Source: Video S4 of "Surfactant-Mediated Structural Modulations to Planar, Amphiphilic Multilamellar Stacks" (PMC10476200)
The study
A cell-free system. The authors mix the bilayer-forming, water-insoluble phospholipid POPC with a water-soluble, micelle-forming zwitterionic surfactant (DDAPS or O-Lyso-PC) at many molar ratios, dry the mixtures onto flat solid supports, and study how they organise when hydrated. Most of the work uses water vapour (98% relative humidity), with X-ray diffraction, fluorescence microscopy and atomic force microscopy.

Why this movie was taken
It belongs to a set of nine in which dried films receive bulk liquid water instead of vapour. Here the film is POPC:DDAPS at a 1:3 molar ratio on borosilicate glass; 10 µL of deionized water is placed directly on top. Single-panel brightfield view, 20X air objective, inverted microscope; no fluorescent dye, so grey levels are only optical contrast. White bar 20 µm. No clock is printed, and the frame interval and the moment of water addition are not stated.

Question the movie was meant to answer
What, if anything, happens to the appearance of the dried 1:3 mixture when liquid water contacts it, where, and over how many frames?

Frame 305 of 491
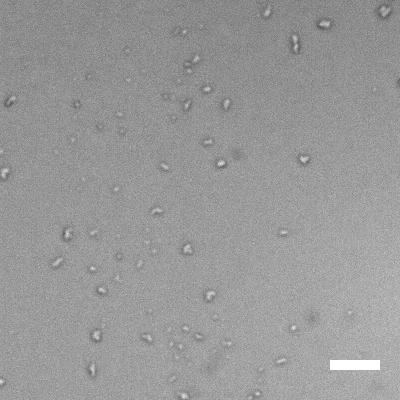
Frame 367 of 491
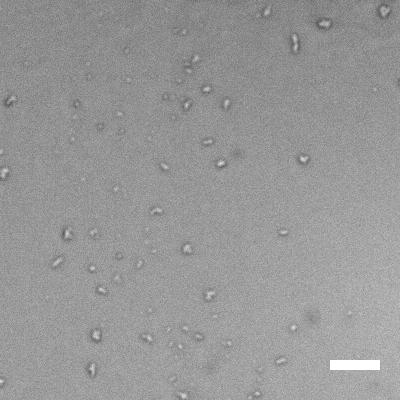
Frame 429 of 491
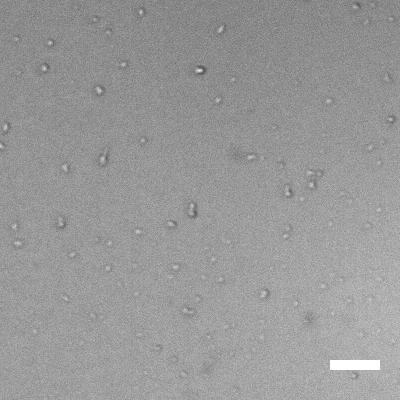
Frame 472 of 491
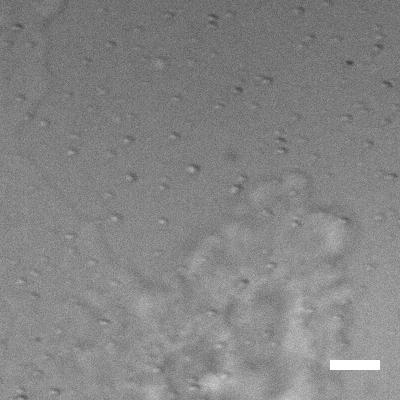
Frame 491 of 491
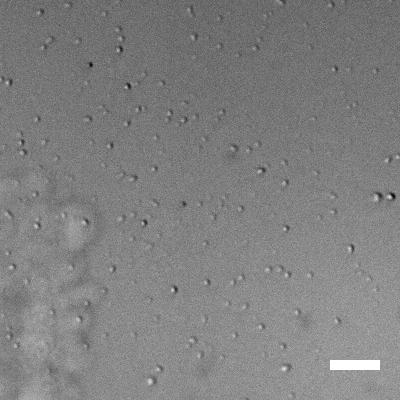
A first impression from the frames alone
Anchored cloudy mass with rounded lobes and straight inner bands survives in a surfactant-rich mixture. Seen: a mass tens of micrometres across, with rounded peripheral lobes and a few bright bands running roughly parallel inside it, shifts by the same distance as the surrounding bodies and does not visibly spread over the last dozen frames. It is blurred while the bodies are sharp, so it lies at another height. Inference: it may be swollen POPC-rich material, perhaps bilayers or another viscous phase, where surfactant has been locally lost or the deposit was thick. This would mean that the 1:3 mixture does not fully disperse even when its thin film does. Material on the other face of the glass is possible.

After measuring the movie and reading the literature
Soft mass still moving in "dissolved" lipid-detergent film
In one movie of a lipid film with three detergent molecules per lipid, which the authors say dissolves in water, a soft lobed mass over 80 micrometres wide is still present at the end and slowly moves and stretches relative to the glass; what it is made of was not tested.

Untested first: the mass's height, composition and lamellar order, and its state before wetting, cannot be recovered from this file. What follows is one mass in one movie.

The mass is real, but not anchored. Late in the 1:3 POPC:DDAPS survey a lobed body at least 80 by 90 um, cut off by the frame, comes into view with the stage motion. It is out of focus over sharp bodies. A thin contour line and pale rounded cells precede it.

By eye and by whole-pixel correlation it shifts with the bodies. Subpixel tracking shows otherwise. From frames 479/480 to 489/490 the bodies move 0.4 px upward, and those under the mass 0.6 px; the large lobe moves 4.1, the upper lobe 2.5, the band and edge 1.4-1.6 px. All 4 mass regions lie outside the null, and none of 14 bodies-only boxes exceeds 0.84 px. The large lobe creeps about 1.5 um over the glass, and the mass stretches. Against this, two earlier bouts of three frames show no resolved relative motion, horizontal motion is within tracker error, and the band and edge pass the null by little. The late bout makes a rigid stain under the glass unlikely and removes 'anchored' and 'does not spread'. 'Survives' cannot be judged, as the movie ends while the mass is changing.

Identity is inferred. In 1 of 5 other movies opened, at 1:2, faint lobed clouds advance into a still field; textured area grows from 0.163 to 0.446 of the frame between frames 264 and 324. Other fields of that movie show walled vesicles and tubules. POPC alone swells into large compartments. Sampled frames at 1:4 DDAPS and 1:3 O-Lyso-PC show no such mass; with one movie per ratio, no trend is claimed. I read the S4 mass as similar swollen, probably bilayer-containing material, at about 0.62. No vesicle wall is resolved, so a non-lamellar gel or material at the droplet's air surface stays possible.

The paper says the mixtures dissolve as mixed micelles in bulk water; Figure S3, opened, covers only 1:1 and mentions floating amorphous lipidic matter. I did not find this mass described. Its kind is ordinary: hydrated lipid films form foam-like mesophases, and a 1:3 DOPC-drug mixture turns from micelles to bilayers on dilution. What is left is one large, moving, undissolved mass at a surfactant-rich ratio in a movie cited as dissolution. A timed focus stack with labelled POPC would decide it.

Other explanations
1. Another lyotropic phase (hexagonal, cubic or viscous DDAPS-rich gel) swelling or dissolving. For: three surfactants per lipid; scalloped edge and bands; no vesicle walls. Against: likeness to the S3 clouds. About 0.20. Not tested.

2. Film at the droplet's air surface, or a refractive plume of dissolving surfactant. For: mean grey falls 152 to 128 along the survey and bodies are obliquely shaded, as might happen near the droplet edge; such material can drift. Against: features a few um wide stay visible and internal structure keeps correlation at or above 0.94 to 489/490. Height not measured. About 0.11.

3. Stain on the underside of the glass. Against: it would move rigidly with the bodies; bodies under the mass agree with far bodies within 0.2 px while the large lobe departs by 3.7 px. For: no relative motion was resolved before frame 477. About 0.04, mainly as leaked liquid below the slide.

4. Focus, compression or tracker artefact. Against: null boxes and constant sharpness. The null boxes contain small bodies, not broad blurred lobes, so the match of texture is imperfect. About 0.03.

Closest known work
NEAREST: PMC10476200 (source, opened by keyword, with Figure S3). Same system; reports floating amorphous particulates at 1:1 and otherwise dissolution. Left as new: one large lobed mass at 1:3 that moves and stretches on the glass.

PMC10433524 (opened by keyword): DOPC with amitriptyline at lipid fraction 0.25, the same 1:3 ratio; dilution toward the CMC enriches aggregates in lipid and gives bilayers (micelles at 40-30 mM, vesicles plus micelles at 20 mM). Same: a 1:3 mixture can form bilayers on dilution. Differs: nanoscopic, in saline, other surfactant, no dried film.

PMC12716198 (opened by keyword): hydrated lipid films give surface buds or volume-spanning foam-like mesophases. Same: foamy swelling. Differs: no excess detergent.

PMC11428285 (opened by keyword only): simulated lamellar surfactant dissolution; nothing matching in the passages returned.

PMC11579963 (abstract only): surfactant droplets on water grow myelin filaments while dissolving.

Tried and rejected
Whole-pixel cross-correlation made the mass look rigidly tied to the bodies, since fine and coarse bands share content; replaced by regional subpixel tracking. A first optimiser with a tiny starting simplex stuck at zero or integer values; redone for 479-491 only, with a null. The earlier bouts were not redone, so their lack of relative motion is weak evidence. A mosaic for full extent was too blurred, with unreliable matches (0.14-0.34) between fast stage moves. Blur was not turned into a height: illumination aperture unknown, no focus series. No speed in um/s: no clock.

